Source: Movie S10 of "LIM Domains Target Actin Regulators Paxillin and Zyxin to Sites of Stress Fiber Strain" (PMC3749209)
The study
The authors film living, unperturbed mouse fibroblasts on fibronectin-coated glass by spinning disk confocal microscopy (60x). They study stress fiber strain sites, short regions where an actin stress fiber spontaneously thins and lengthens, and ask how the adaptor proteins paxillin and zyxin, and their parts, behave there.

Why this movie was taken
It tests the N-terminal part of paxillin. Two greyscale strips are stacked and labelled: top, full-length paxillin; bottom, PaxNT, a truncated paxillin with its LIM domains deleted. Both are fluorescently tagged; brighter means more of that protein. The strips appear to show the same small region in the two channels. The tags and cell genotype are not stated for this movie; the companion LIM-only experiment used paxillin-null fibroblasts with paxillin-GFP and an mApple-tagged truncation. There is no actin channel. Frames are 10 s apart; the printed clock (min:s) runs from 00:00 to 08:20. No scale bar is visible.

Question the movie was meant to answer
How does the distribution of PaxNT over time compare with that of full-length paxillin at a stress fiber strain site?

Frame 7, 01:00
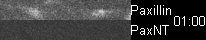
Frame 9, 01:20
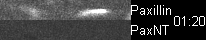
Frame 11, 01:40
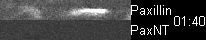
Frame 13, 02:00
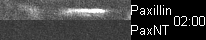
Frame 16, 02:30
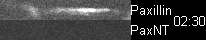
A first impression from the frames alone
The strain site recruits paxillin as a one-sided advancing front, with the opposite boundary nearly fixed. Seen: after the patch appears at 01:00, the paxillin zone lengthens in steps toward the older patch until about 03:00. Its far boundary hardly moves through 02:20. The leading end stays dim and graded, and the core fills in behind it. Established: strained fiber segments lengthen under myosin tension and collect LIM proteins. Inference: either one end is anchored or stiffer while contraction pulls the other, or failure spreads in one direction along the fiber and exposes binding sites successively. The second would be a travelling yield front rather than stretching of one fixed piece of fiber. The movie cannot separate the two because it lacks actin and fixed marks.

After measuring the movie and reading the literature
Stress fibre strain site lengthens from one end
When a cell's internal cable gives way, the paxillin-marked weak stretch here grows mainly from one end; in one companion movie the neighbouring cable visibly moves away with that end, but in this movie a failure front running along a still cable could not be ruled out.

The test that would decide the cause came out against the preferred reading in this movie, weakly. If fibre is pulled away with the advancing end, marks ahead of it should travel at its speed. In S10 they did not detectably do so; two of three overlapping bands matched best near zero speed, even after static structure was subtracted. A noise-matched control recovered the right answer in 73% of trials, so this is not an empty null, although a stationary neighbouring fibre could produce it.

The observation itself is sound for this one site. Between 01:00 and 02:30 one boundary of the paxillin zone travels 4.8 px per frame, about 45 nm/s, while the other stays within a few pixels. Image shift is at most 3 px and background is steady. The newest part stays dim, and a faint lobe later appears beyond the fixed end.

Among five companion movies, one (S9) is clearly one-sided, two (S1, S3) are lopsided but confounded, one (S2) grows both ways and one (S5) could not be scored. S9 has visible puncta outside the site. Its front moves 2.2 px per frame and the nearest puncta 2.4 and 2.2, with speed falling with distance; a scan peaks at front speed and finds nothing at rest. In that one site the boundary moves with the fibre, and the fibre beyond shortens. Whether tension, adhesion or stiffness sets the direction was not tested anywhere.

For S10, evidence for stretching is indirect: a faint mark moving toward the patch before recruitment, and faster motion inside the site near its advancing end. I put stretching at about 60% and a travelling front at about 30%.

Most of this is already on the page in the source. Fig 5J is this site's wedge; Fig 5H and Fig S1B show others, and Fig S1A is roughly symmetric. Fig 3G shows alpha-actinin striations level on one side and sloping away on the other as a site opens, which is close to the check the first reader requested, though in zyxin-null, paxillin-depleted cells. The authors define strain by lengthening between flanking marks but do not discuss direction in the text read. The nearest other paper opened, PMC3711034, shows paxillin at mechanically damaged fibres that elongate and recover. The 2010 primary account was not available.

What is left is a loose lead: the fixed end tends to lie nearer a bright adhesion-like patch, in S10 the lower-right one. It rests on a handful of cropped sites judged by eye, with S2 not fitting a one-sided rule.

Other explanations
(1) Travelling yield or binding front over nearly stationary fibre: about 30% here. For: the near-static signal ahead of the front. Against: excluded in S9 (1 of 1 well-tracked site), and the speed gradient inside the main site. (2) Drift, focus or threshold effect: about 2%; at most 3 px shift against 45 px, stable background, immobile far edge. (3) Something other than a strain site, or paxillin redistributing along the fibre from the first spot: about 8% together. Total signal rises about sixfold in frames 7-15 (673 to 4045), against pure redistribution; the authors call it a strain site, but there is no actin channel here. These odds are judgements.

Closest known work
Nearest opened: PMC3749209 itself (the event is plotted; lengthening between flanking marks is stated; asymmetry is visible but not discussed). PMC3711034 (opened by keyword): paxillin accumulates through its LIM domains at AFM-damaged stress fibres that thin, elongate and recover; damage is imposed and the passages read do not discuss one-sided growth. PMC11118565 (opened by keyword): classifies strain sites by where actin recovers and selects stable-length sites; about repair, not direction of lengthening. PMC5477492 (opened by keyword): puncta flow along stress fibres under local RhoA activation with zyxin accumulation; optogenetic. Smith 2010 (source's ref 6), the primary account of strain sites and fiduciary tracking, was not found or read and may already show this. Left as new: only the numbers for this site and an untested adhesion-distance idea.

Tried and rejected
Co-moving versus static scan ahead of the front in main: no significant co-moving signal, and a weak near-static one that survived static subtraction in two overlapping row bands; a control at reduced contrast and added noise recovered the S9 answer in 98%, 73%, 38% and 27% of trials at mark rms 5.0, 1.5, 0.75 and 0.4. First S3 edge measurement was cropped at x=25 and so could not show rear-edge motion; redone uncropped. S9 long mark tracks merge after about frame 25 and the S1 actin track is noisy at first. PaxNT strip checked for a hidden wedge: changes of 1-3 grey levels, correlation 0.32 with the paxillin profile but strongest at the right end, not at the core; no convincing recruitment.

